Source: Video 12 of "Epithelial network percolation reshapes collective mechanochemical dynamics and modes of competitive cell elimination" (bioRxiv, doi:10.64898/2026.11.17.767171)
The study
The authors mix control MDCK epithelial cells with MDCK cells carrying DNA damage, film the mixed monolayer over days, and ask how the two populations affect each other's ERK signalling, movement and fate. Damaged cells ("MWO") had 1 h of mitomycin C followed by washout; control cells ("DWO") had DMSO followed by washout.

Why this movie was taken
It is a close view of a late stage of the co-culture, when small groups of MWO cells sit among many connected DWO cells. It is used to follow MWO cells together with ERK activity in their DWO neighbours. MWO cells are magenta (in these co-cultures the magenta label is Lifeact-mCherry, an F-actin marker). Nuclei carry the ERK FRET biosensor EKAREV-NLS: hue gives the FRET/CFP ratio (ERK activity) and brightness the FRET-channel intensity. The colour bar is not in the frames; warm hues are presumably higher activity. Single panel, confocal, 41 frames; the printed clock runs from -200 to 200 min, about 10 min per frame. Time 0 is set by an event in one MWO cell. Scale bar 50 µm.

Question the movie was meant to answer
What happens to the MWO cells over this period, and does ERK activity in the surrounding DWO cells change, and if so when and where?

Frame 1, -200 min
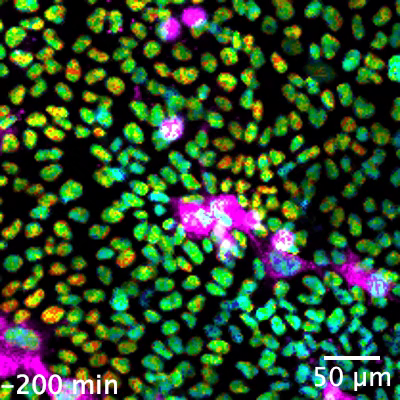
This is an MDCK monolayer in which a few DNA-damaged MWO cells are surrounded by a crowded sheet of undamaged DWO cells. Mitomycin C crosslinks DNA and blocks division, and arrested epithelial cells typically enlarge while untreated neighbours keep multiplying. That fits the scene: the MWO cells have spread, Lifeact-rich bodies and some nuclei much larger than the small, closely packed DWO nuclei.

In epithelia, ERK activity is known to pass between cells when one cell sheds EGFR ligands and activates the next (PMC4337632), and dying cells can trigger such waves (PMC11308913). The movie tests whether an event in an MWO cell does this to its DWO neighbours.

At this point the MWO cells persist as a small central cluster, joined by thin, F-actin-containing processes to cells further along a chain, with other spread cells at the field's edge. Several others are compact, rounded and Lifeact-bright; they are probably being squeezed out or already lie on top of the sheet, though one frame cannot show this. DWO ERK activity is graded across the field: highest in the left-hand sheet, lower toward the upper right, and lowest below and beside the chain. No ring of activation surrounds the central cluster, so the gradient probably belongs to the DWO sheet as a whole; one frame cannot tell whether it is rising or fading. Lifeact overlap makes ERK readings within the MWO cells themselves unreliable.

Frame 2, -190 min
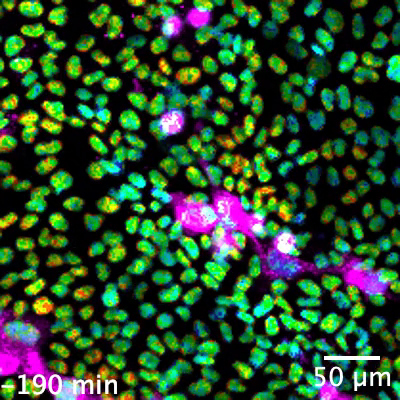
The DWO sheet is still fluid and moving around MWO cells that stay comparatively anchored. To the left of the central MWO cluster, DWO nuclei shift by roughly 10 µm, mostly up and away from it, while nuclei near the upper left edge drift down. These differing directions, with the cluster nearly stationary, point to local collective flow rather than stage drift. The MWO cells probably stay put because they are large, spread and well attached.

Within the cluster, the two main MWO bodies look more distinct, with a clearer notch between them, but they remain joined to the chain. The rounded MWO cells stay compact and none visibly detaches, so whether they are being extruded is still open.

ERK activity falls across much of the DWO sheet. The drop is largest in the upper part, above all the upper right, while the lower left stays the most active and the already low patch below the chain barely changes. No front is centred on an MWO cell. This looks like a sheet-wide activation fading away, with the left side lagging, rather than scattered fluctuation of single cells.

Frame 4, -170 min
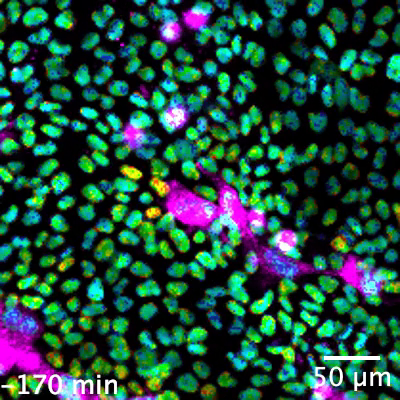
A loose MWO cell or cell body is probably tumbling over the sheet. The blurred Lifeact-positive body below the central cluster disappears from there, and a similar one appears at the cluster's upper left, then farther out along the same line. If these are one object, it covers roughly 50-70 µm per 10 min, far too fast for MDCK crawling, so it had already been shed. The large left MWO cell stays attached and elongates toward its DWO neighbours.

ERK completes its fall across the DWO sheet. At -180 min the upper right is already quiet while the left and lower-left cells keep more activity; by -170 min almost the whole sheet is low. This order, right before left, fits the tail of an activity pulse and would be hard to produce by an acquisition shift.

Against that decline, two DWO cells at the left MWO cell's tip switch from low to high ERK within about 10 min, and a third beside it follows. This local activation could reflect ligand release or mechanical contact, from the attached cell or the passing body. It has not spread as a wave.

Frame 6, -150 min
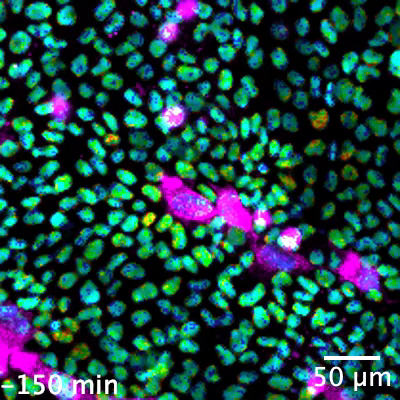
The ERK activation beside the left MWO cell behaves as a brief local pulse. The two DWO cells at its tip cool over about 20 min, while a fourth DWO cell next to the third turns on by -160 min and then fades; only one clearly warm cell remains. Activation reached perhaps one more neighbour and died out, as expected if ligand or stretch is too weak to trigger a relay. Separately, a few DWO cells in the right-hand sheet switch on by -150 min, some over 100 µm from the cluster, so this probably reflects spontaneous firing.

The left MWO cell is remodelling: Lifeact thins over its very large nucleus and concentrates in a lump at its tip, possibly a contracting protrusion. The right MWO cell withdraws its upper process and becomes more compact, and the link to the far cell fades.

The presumed shed body barely moves, then jumps about 60 µm, which supports loose, intermittent drift over the sheet.

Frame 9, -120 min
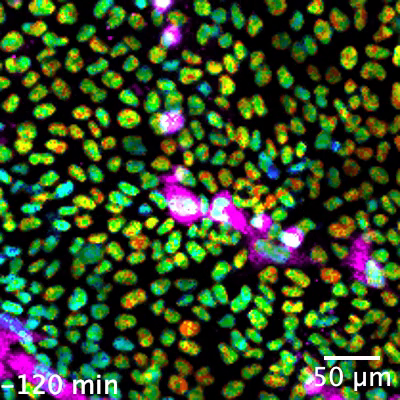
ERK activity rises across most of the DWO sheet, and the rise is directional. After little change at -140 min, DWO cells along the right side of the field turn on by -130 min while the rest stay low; by -120 min the activation has passed the central MWO cluster, and mainly the lower-left cells lag. The activation therefore appears to enter from outside the field rather than start at the cluster. The apparent front moves at about 25 µm/min, far faster than the roughly 1.5 µm/min of ligand-relayed ERK bursts in mouse skin (PMC4337632). A fast signal could carry it, or DWO cells could be firing on their own rhythm with small delays from right to left, so that no signal need travel that fast.

MWO nuclei in the cluster and chain also shift from the lowest hues toward mid hues by -120 min. Lifeact overlap alone would not add that component, so the MWO cells probably receive the pulse too, at lower activity than their DWO neighbours.

The left MWO cell reshapes its tip and keeps a footprint near 1,250 µm², so it is not collapsing; its nucleus looks brighter as its hue shifts. The presumed shed body is gone by -140 min, consistent with it being loose.

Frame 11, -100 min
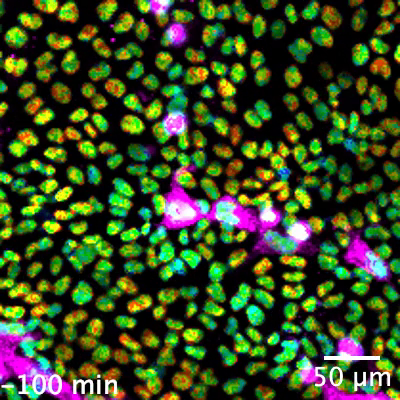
The ERK rise now behaves like a pulse crossing the DWO sheet. The lower-left cells, which lagged at -120 min, switch on by -110 min and stay warm, while many DWO cells on the right, where activation began, cool toward mid hues by -100 min. This sequence of late activation on one side and decay on the other is hard to produce by a uniform focus or acquisition shift, so it strengthens the case for a real signal entering from outside the field. DWO cells close to the central cluster are among the cooler ones, so the cluster shows no sign of being a source.

The left MWO cell is still adherent and remodelling: it sends a Lifeact-rich process up around a DWO nucleus and becomes angular, while its footprint stays near 1,240 µm². The rounded cells by the chain persist. Compact Lifeact-positive bodies appear abruptly elsewhere, one only at -110 min and another near the lower right at -100 min, probably loose shed material.

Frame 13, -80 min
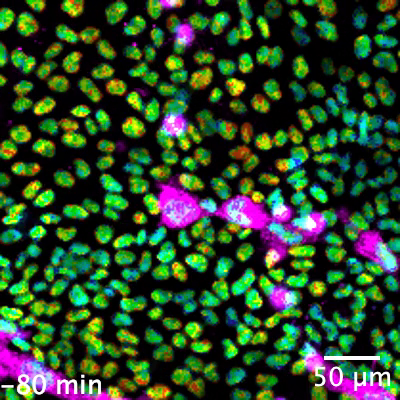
The ERK pulse is now decaying across the DWO sheet, roughly in the order it arrived. Cells on the right, which switched on first, drop to the coolest hues by -80 min; many lower-left cells, which switched on late, also cool, while the upper-left and upper-central cells keep more activity. This uneven decay fits phosphatases and negative feedback ending a transient activation. No activated ring surrounds the MWO cluster.

The left MWO cell withdraws the process it sent around a DWO nucleus within about 10 min, becoming broad and compact; its large nucleus stands out again as Lifeact overlap thins. The right MWO cell broadens, and a narrow bridge still joins the two. The thin MWO cell farther along the chain gains a Lifeact-positive extension below it by -80 min, either a new process or a small body settling there. A compact Lifeact-positive body carrying nuclear signal shifts nearly 40 µm between -90 and -80 min, so it is probably a whole loose cell that has been shed.

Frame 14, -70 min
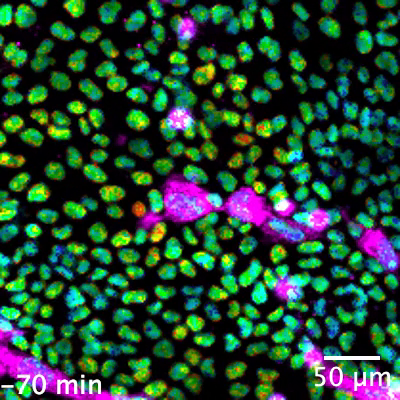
The left MWO cell extends a new Lifeact-rich process, this time down and to the left, and ERK activity rises locally at its tip. The DWO cell just below the tip switches from low to high ERK within 10 min, while the one above it, already fairly active before the process arrived, becomes hotter still. A third neighbour beside the cell body cools and another small cell near the tip stays low, so there is no ring or wave. This resembles the -170 min episode at this cell's earlier tip and makes local stretch or contact-dependent ligand signalling more plausible than a passing shed body, though two coincidences do not prove cause.

The activation stands out because the sheet-wide pulse keeps decaying, now in the upper left too; a few upper-central cells remain active.

The Lifeact-positive extension below the chain, with its compact bright end, is gone, so it was probably a transiently resting loose body. The narrow bridge between the two main MWO cells persists.

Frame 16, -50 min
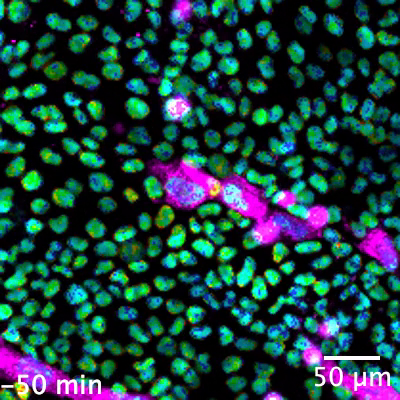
The left MWO cell retracts its lower-left process by -60 min, and the ERK activation at that tip fades: the upper of the two DWO cells there has been cooling since -70 min, while the lower stays hot at -60 min and is much cooler by -50 min. The cell has meanwhile built a dense Lifeact-rich band on its opposite side, reaching toward the right MWO cell. The small nucleus squeezed between the two cells switches from low to warm ERK within 10 min and stays warm, though Lifeact overlap muddies its hue. This third coincidence supports a contact or stretch input, but still does not prove it.

The right MWO cell elongates and its nucleus emerges from Lifeact overlap. A rounded Lifeact-positive body now sits against the chain's lower edge at both -60 and -50 min; it is probably the loose one seen below at -70 min, about 50 µm away.

Elsewhere the DWO sheet has cooled almost uniformly, ending the broad pulse. A few DWO nuclei near the cluster look large and dim, perhaps entering mitosis as the biosensor disperses.

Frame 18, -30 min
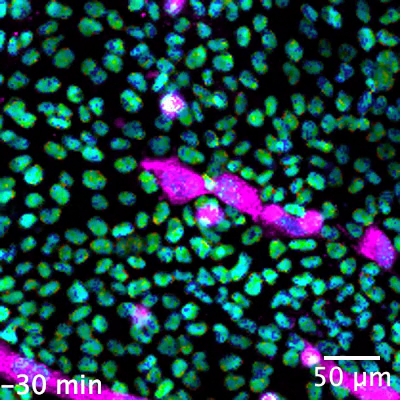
The left MWO cell redirects its protrusion, but this time its DWO neighbours do not respond. By -40 min it has sent a narrow Lifeact-rich process up and to the left, which persists at -30 min, yet the DWO nuclei at its tip stay at low-to-mid ERK. That weakens the contact or stretch explanation: a new protrusion alone is not sufficient. The small nucleus squeezed between the two main MWO cells cools stepwise, so its activation was again transient.

By -30 min both main MWO nuclei have slipped toward the lowest hues and are hard to see under Lifeact. A falling biosensor ratio, in step with the quiet sheet, is enough to explain this, so it need not mean nuclear damage or a thicker actin cortex. Both cells remain attached.

The rounded body below the chain is gone, and a similar one lies about 45 µm away under the cluster. Another apparently crosses the lower sheet at roughly 75-90 µm per 10 min. Both are probably loose shed cells, and neither leaves ERK activation along its path.

The DWO sheet stays quiet. One large, dim DWO nucleus now looks elongated, tentatively supporting mitosis.

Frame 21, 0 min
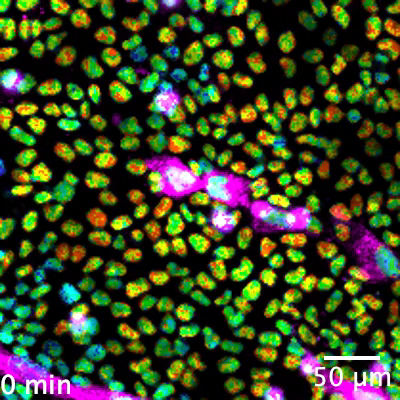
A second ERK pulse sweeps the DWO sheet, about two hours after the first and again from the right. The sheet is still quiet at -20 min; by -10 min the right half is active with a clear boundary near the central MWO cluster, and by 0 min most left-hand cells are on too. Having active and quiet cells in one frame rules out a uniform acquisition shift. The front again exceeds 100 µm in 10 min, fast for ligand relay. The lower-left corner lags, and a small patch around the upper rounded MWO cell stays low, perhaps refractory.

The MWO cells seem to respond in the same order. The far right cell loses dense Lifeact and its nucleus emerges by -10 min, then it spreads further; the two main cluster nuclei brighten and shift hue only at 0 min. This suggests the cluster receives the pulse rather than starts it, with overlap limiting the ERK reading. The far right cell remains a possible source, since it changes with its neighbours. The cluster cells stay attached.

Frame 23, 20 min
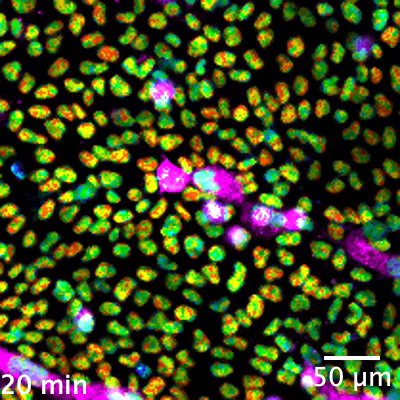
The left MWO cell begins to collapse while the ERK pulse is still high around it. Its footprint falls from about 1,210 µm² at 0 min to 900 at 10 min and 670 at 20 min, as it withdraws its process and Lifeact fills the cell. This fits actomyosin-driven rounding, the likely first step of elimination from the sheet.

Its nucleus, plainly outlined at 0 min, appears as a curved remnant at 10 min and specks by 20 min, while the right MWO nucleus stays clear. Nuclear breakdown in apoptosis could do this, but the same nucleus was also nearly invisible under Lifeact at -20 and -10 min and reappeared when its hue shifted, so a falling biosensor ratio beneath dense Lifeact is as likely. Death is unproven. The cell still touches the right MWO cell.

The pulse reaches the lagging lower-left DWO cells by 10–20 min, and the low patch around the upper rounded MWO cell also warms. The pulse reached the cell's neighbours shortly before its rapid shrinkage, so the collapse cannot have started it. At 0 and 10 min these neighbours are no warmer than the sheet; at 20 min the DWO nuclei within about 40 µm are modestly hotter than their surroundings, suggesting a local addition once rounding has begun.

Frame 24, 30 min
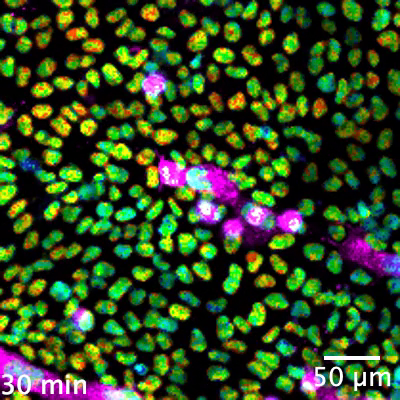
The second ERK pulse is now decaying across the DWO sheet, again roughly in the order it arrived. Right-hand cells that activated first are mostly at mid-to-low hues, and many cells below the cluster have cooled. The upper-left sheet stays warmest, as it did after the first pulse, which supports a transient limited by negative feedback.

The left MWO cell keeps contracting, from about 670 to 550 µm², less than half its footprint at 0 min. Its visible nuclear signal is a few bright clumps within dense Lifeact; these could be a condensing nucleus or a low-ratio nucleus mostly hidden, so the frame does not separate death from rounding of a living cell. It is still in contact with the sheet. The right MWO cell, its nucleus intact, shifts about 5 µm toward it and now abuts it broadly, perhaps pulled by the contraction or filling freed space; nearby rounded bodies move the same way, so wider flow may contribute.

The local excess of ERK around the collapsing cell shrinks to a few DWO cells, most clearly on its left side, while those just below it cool. They no longer surround it, and the warm upper-left sheet makes a specific response hard to separate.

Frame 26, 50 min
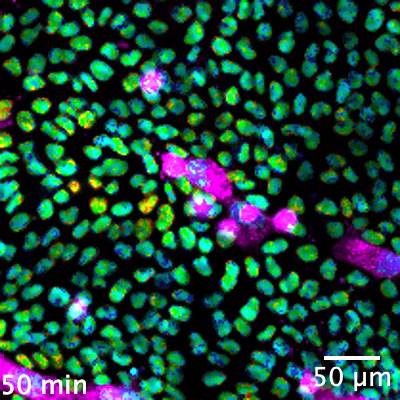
The left MWO cell nearly completes its collapse: by 50 min it is a smooth, rounded body about 24 µm across, with a footprint near 450 µm², little more than a third of that at 0 min. The fastest loss came in the first 20 min and the cell is now only slowly shrinking, as expected when cortical contraction has nearly finished rounding it. It still touches the right MWO cell, so extrusion is not shown. Its nuclear clumps fade under dense Lifeact. The right MWO nucleus turns mottled in the same way as the pulse ends although that cell stays spread, so fading nuclear signal is better read as a falling biosensor ratio beneath Lifeact than as proof of death.

The second ERK pulse ends as the first did. Most of the sheet has cooled by 40 min, the upper left by 50 min. Against this decline, several DWO cells below and left of the collapsing cell, roughly 40–70 µm away, turn warm at 50 min, while those directly touching its left side have cooled. Recent activation may leave these closest cells refractory, or the trigger may lie elsewhere: a small, compact, hot nucleus appears among the group by 40 min and a second by 50 min, perhaps new daughters or a dying DWO cell.

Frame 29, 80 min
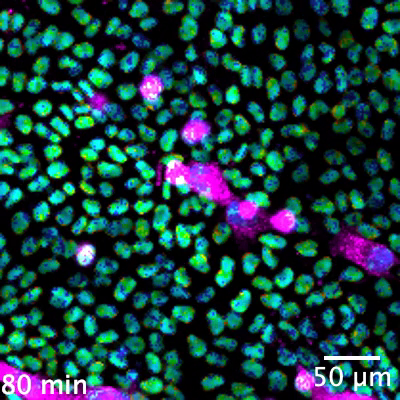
The DWO sheet appears to be closing in on the collapsed left MWO cell, consistent with the start of extrusion. Between 60 and 80 min neighbouring DWO nuclei move against its upper and lower edges, one bending into a crescent, and biosensor signal increasingly overlaps its Lifeact there, as if neighbours are sliding underneath. The body shrinks only slightly, leaving a thin Lifeact-positive strip on its outer side, probably remnant membrane or a retraction fibre. It still touches the right MWO cell, so it has not detached.

The right MWO nucleus is obscured at 70 min but partly visible again by 80 min, favouring overlap over damage. Rounded bodies leave the cluster's lower side while another appears above it, probably loose cells drifting.

The warm DWO group cools from 60 min, and its two small nuclei persist at ordinary hues, making daughters likelier than death. ERK is then low sheet-wide, with no ring around the collapsed cell, so this stage of its removal proceeds without a visible local ERK burst.

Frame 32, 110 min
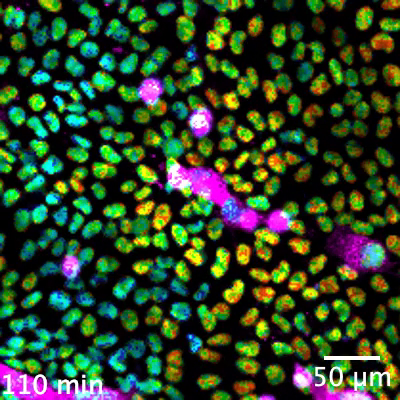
A third ERK pulse crosses the DWO sheet, again from the right and about two hours after the second, so the sheet appears to fire recurrently rather than in response to one MWO collapse. The study's DWO-only sheets also show ERK fluctuations, with a weak tendency to return after about 100 min, so MWO cells are not needed for such activity. Only scattered cells near the right edge are warming at 100 min; by 110 min activation has passed the cluster, while the far left and lower left lag. The far-right MWO nucleus is still low at 100 min and shifts to mid hue only afterwards, which weakens my suggestion that it is the source.

Two DWO cells, one just above the collapsed MWO cell, show large, diffuse biosensor signal from 100 min and stay comparatively cool as neighbours activate, probably because they are entering mitosis.

The collapsed cell still touches the right MWO cell. More nuclear signal overlaps it, continuous with a DWO nucleus whose rim projects beyond its upper edge, consistent with a neighbour sliding under it, and its outer strip breaks up. The next MWO cell along the chain loses its spread Lifeact skirt and its nucleus narrows, suggesting that it too is contracting or being squeezed.

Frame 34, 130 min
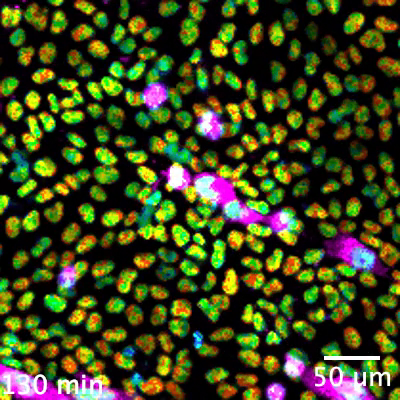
The third ERK pulse finishes crossing the DWO sheet. Most lagging left-hand cells are warm by 120 min and nearly all by 130 min, while some cells below the far-right MWO cell begin to cool. The right MWO nucleus and the next one along the chain again brighten and shift hue only after the front has passed, as in the second pulse, supporting them as receivers, though Lifeact overlap limits the reading.

The collapsed MWO cell begins to separate from the right MWO cell. Their contact narrows by 120 min, and by 130 min only weak Lifeact signal joins them, with a DWO nucleus at the lower edge of the gap. A DWO nucleus also overlaps much of the rounded body, its warm rim projecting above, so the two are probably stacked. This fits neighbours closing underneath during extrusion, though a single projected view cannot show height and the cell's own nucleus may contribute. With the whole sheet active, no local ring can be resolved.

The two suspected mitotic DWO cells now elongate, their biosensor still diffuse, which strengthens the case for division. The far-right MWO cell narrows as its Lifeact becomes denser and its nucleus shifts to lower hues, suggesting contraction or lateral squeezing; it stays spread with an intact nucleus.

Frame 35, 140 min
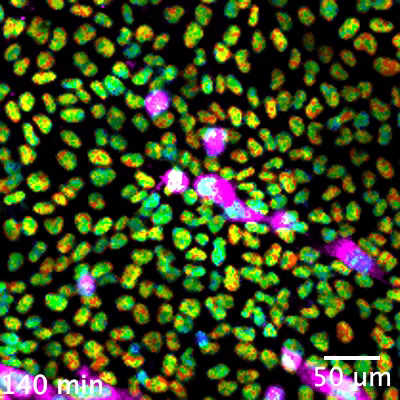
The third ERK pulse is starting to decay across the DWO sheet. Many cells below the cluster and in the left sheet slip from warm to mid hues within 10 min, although the left cells were among the last to activate. Warm cells persist in patches, including the right side, so this decay follows arrival order less clearly than before. No activated ring surrounds the collapsed MWO cell.

That cell remains a dense, rounded body with a thin outer tail, and a DWO nucleus now sits plainly between it and the right MWO cell. This supports their separation and fits neighbours closing in. Nuclear signal still fills much of the body and runs into a DWO nucleus at its upper edge, so it may already ride partly over a neighbour, but its height cannot be read here.

The far-right MWO nucleus moves still further to low hues, partly through Lifeact overlap.

The elongated, diffuse DWO signal below the collapsed cell gives way to smaller, dim bodies, possibly daughters. Left-hand DWO nuclei flow about 12 µm downward, whereas the lower-left rounded body slides about 18 µm sideways past a stationary neighbour, so it is probably loose on top.

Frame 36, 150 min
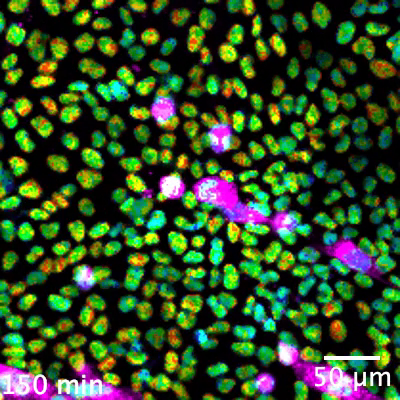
The collapsed MWO cell pulls further free of its surroundings. It is a smooth body about 23 µm across, and its outer tail breaks off as a small Lifeact-positive fragment that drifts away with the DWO cells moving left. This fits loss of a last retraction fibre. Lifeact signal in the gap to the right MWO cell falls close to background, so the two are now apart. Nuclear signal overlaps the body and DWO nuclei peep out at its upper and lower edges, consistent with neighbours lying beneath it, but its release is not shown.

The third ERK pulse keeps decaying. Right-hand DWO cells reach mid-to-low hues while the left keeps more warm cells, so the decay now follows arrival order better than I judged at 140 min. No ring marks the detaching cell.

The right MWO nucleus turns mottled and the next one along the chain dims. Similar mottling followed the second pulse and reversed, so a fading biosensor ratio under Lifeact is likelier than nuclear damage. Below the collapsed cell, a large, diffuse biosensor signal appears, perhaps another DWO cell entering mitosis or overlapping neighbours.

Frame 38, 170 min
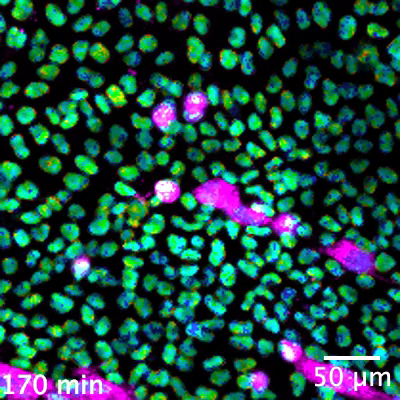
The third ERK pulse ends across the DWO sheet, about an hour after it entered. At 160 min the right side is already low while warm cells remain in the left and upper sheet; by 170 min almost all are low, with only isolated warmer cells. The decay again follows arrival order, as expected if negative feedback resets each cell.

The collapsed MWO cell keeps its size and smooth outline but shifts about 5 µm away from the right MWO cell, widening the gap occupied by a DWO nucleus. At 160 min the DWO cells closest to it, within about 40 µm, stay warmer than the surrounding sheet even after allowing for the left-to-right gradient; by 170 min they have largely cooled. ERK therefore lingers briefly next to the rounded cell, perhaps through contact or stretch as neighbours close under it, but does not spread outward.

The right MWO nucleus fades into overlapping Lifeact. It dimmed similarly after the second pulse and recovered, so a falling biosensor ratio plus overlap is likelier than death, and its body stays spread. A rounded MWO body travels about 35 µm to the upper rounded cell, outpacing its neighbours, probably loose on top, without activating DWO cells along its path.

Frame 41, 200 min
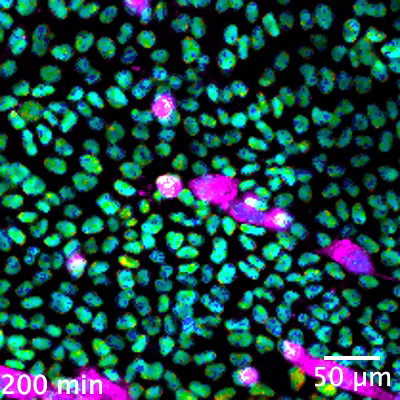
The DWO sheet stays in its low-ERK phase between pulses. Only isolated cells are warm: one under the chain at 180 min fades within 10 min, and two beside the lower-right MWO cell are warm at 200 min. These could be spontaneous firing or the first cells of another pulse, but the movie ends too early to tell.

The collapsed MWO cell remains a dense sphere about 22 µm across, roughly a third of its footprint at 0 min, with its broken tail reduced to specks. It shows no ERK ring. Nuclear signal still lies over or under it, so it may rest above a DWO cell, but it does not drift away as the loose bodies do, so full release is not shown. The right MWO cell withdraws toward an oval and its link to the next cell thins, while its broadened side halves the gap to the collapsed cell, so the earlier widening was not steady.

The rounded MWO body near the upper one drifts over 100 µm in 30 min and leaves the field without activating DWO cells, confirming it was loose. Below the collapsed cell, diffuse DWO signal gives way to small nuclei, probably daughters.

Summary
This MDCK monolayer has crowded DWO cells around a few large MWO cells. ERK activity in the DWO sheet rises and falls as recurrent pulses. The movie opens on the fading tail of one; three more enter from the right at about -130, -10 and 100–110 min and reach the left, usually the lower left, last. Each lasts about 45–50 min at half height and decays broadly in order of arrival, as expected if negative feedback resets each cell. MWO nuclei shift hue with the pulses, so they probably receive them weakly. The left MWO cell of the central cluster extends and retracts Lifeact-rich processes until about -30 min. Its footprint then collapses from about 1,210 µm² at 0 min to 670 at 20 min and 450 at 50 min, ending as a sphere about 22 µm across. DWO nuclei press against and apparently under it from 60–80 min, and it separates from the right MWO cell at about 130–150 min. Rounded MWO bodies drift rapidly over the sheet, probably already shed. The other spread MWO cells remain attached.

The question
The movie answers this partly. One MWO cell rounds up between 0 and 50 min and loses its contact with its MWO neighbour; completed extrusion is not shown, and death is unproven because its nuclear signal also vanished reversibly under Lifeact before 0 min. DWO ERK changes across the whole sheet. The second pulse is absent at -20 min, covers the right half at -10 min and reaches the cell's neighbours just before its rapid shrinkage, so the collapse did not start it. The pulse could help trigger rounding, but the first and third pass without a comparable event, and one cell cannot establish cause. Neighbours are no warmer than the sheet at 0–10 min, modestly warmer within about 40 µm at 20 min, and warmer again as the third pulse fades at 160 min. No outward wave follows.

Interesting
1. DWO pulses recur about every two hours, with apparent fronts near 25 µm/min, against about 1.5 µm/min for ligand relay in mouse skin (PMC4337632). This could be a fast relay or a phase gradient among cells firing on their own rhythm. The study's DWO-only sheets also fluctuate, weakly returning after about 100 min, so MWO cells are not required. Recurrence is fairly certain, the mechanism unknown. Test with one-minute imaging, a wider field, calcium reporters, and EGFR or ADAM17 inhibition.

2. DWO cells beside the left MWO cell activated briefly at -170 and -70 min, and a squeezed nucleus at -60 to -50 min, but none responded to the process at -40 to -30 min; ERK was again locally raised at 20 and 160 min. Contact or stretch may add to, or prolong, ERK activity in neighbours that are not refractory. Confidence is low to moderate. Test by optogenetically inducing protrusion or rounding at different pulse phases.

3. The far-right MWO cell spreads with thinner Lifeact as the second pulse arrives (-10 to 0 min), and contracts as the third decays (130–140 min); the left cell collapses during the second. Pulses may modulate MWO contractility or attachment. Confidence is low, given few cells. Test by correlating MWO area and myosin with neighbour ERK, with and without MEK inhibition.

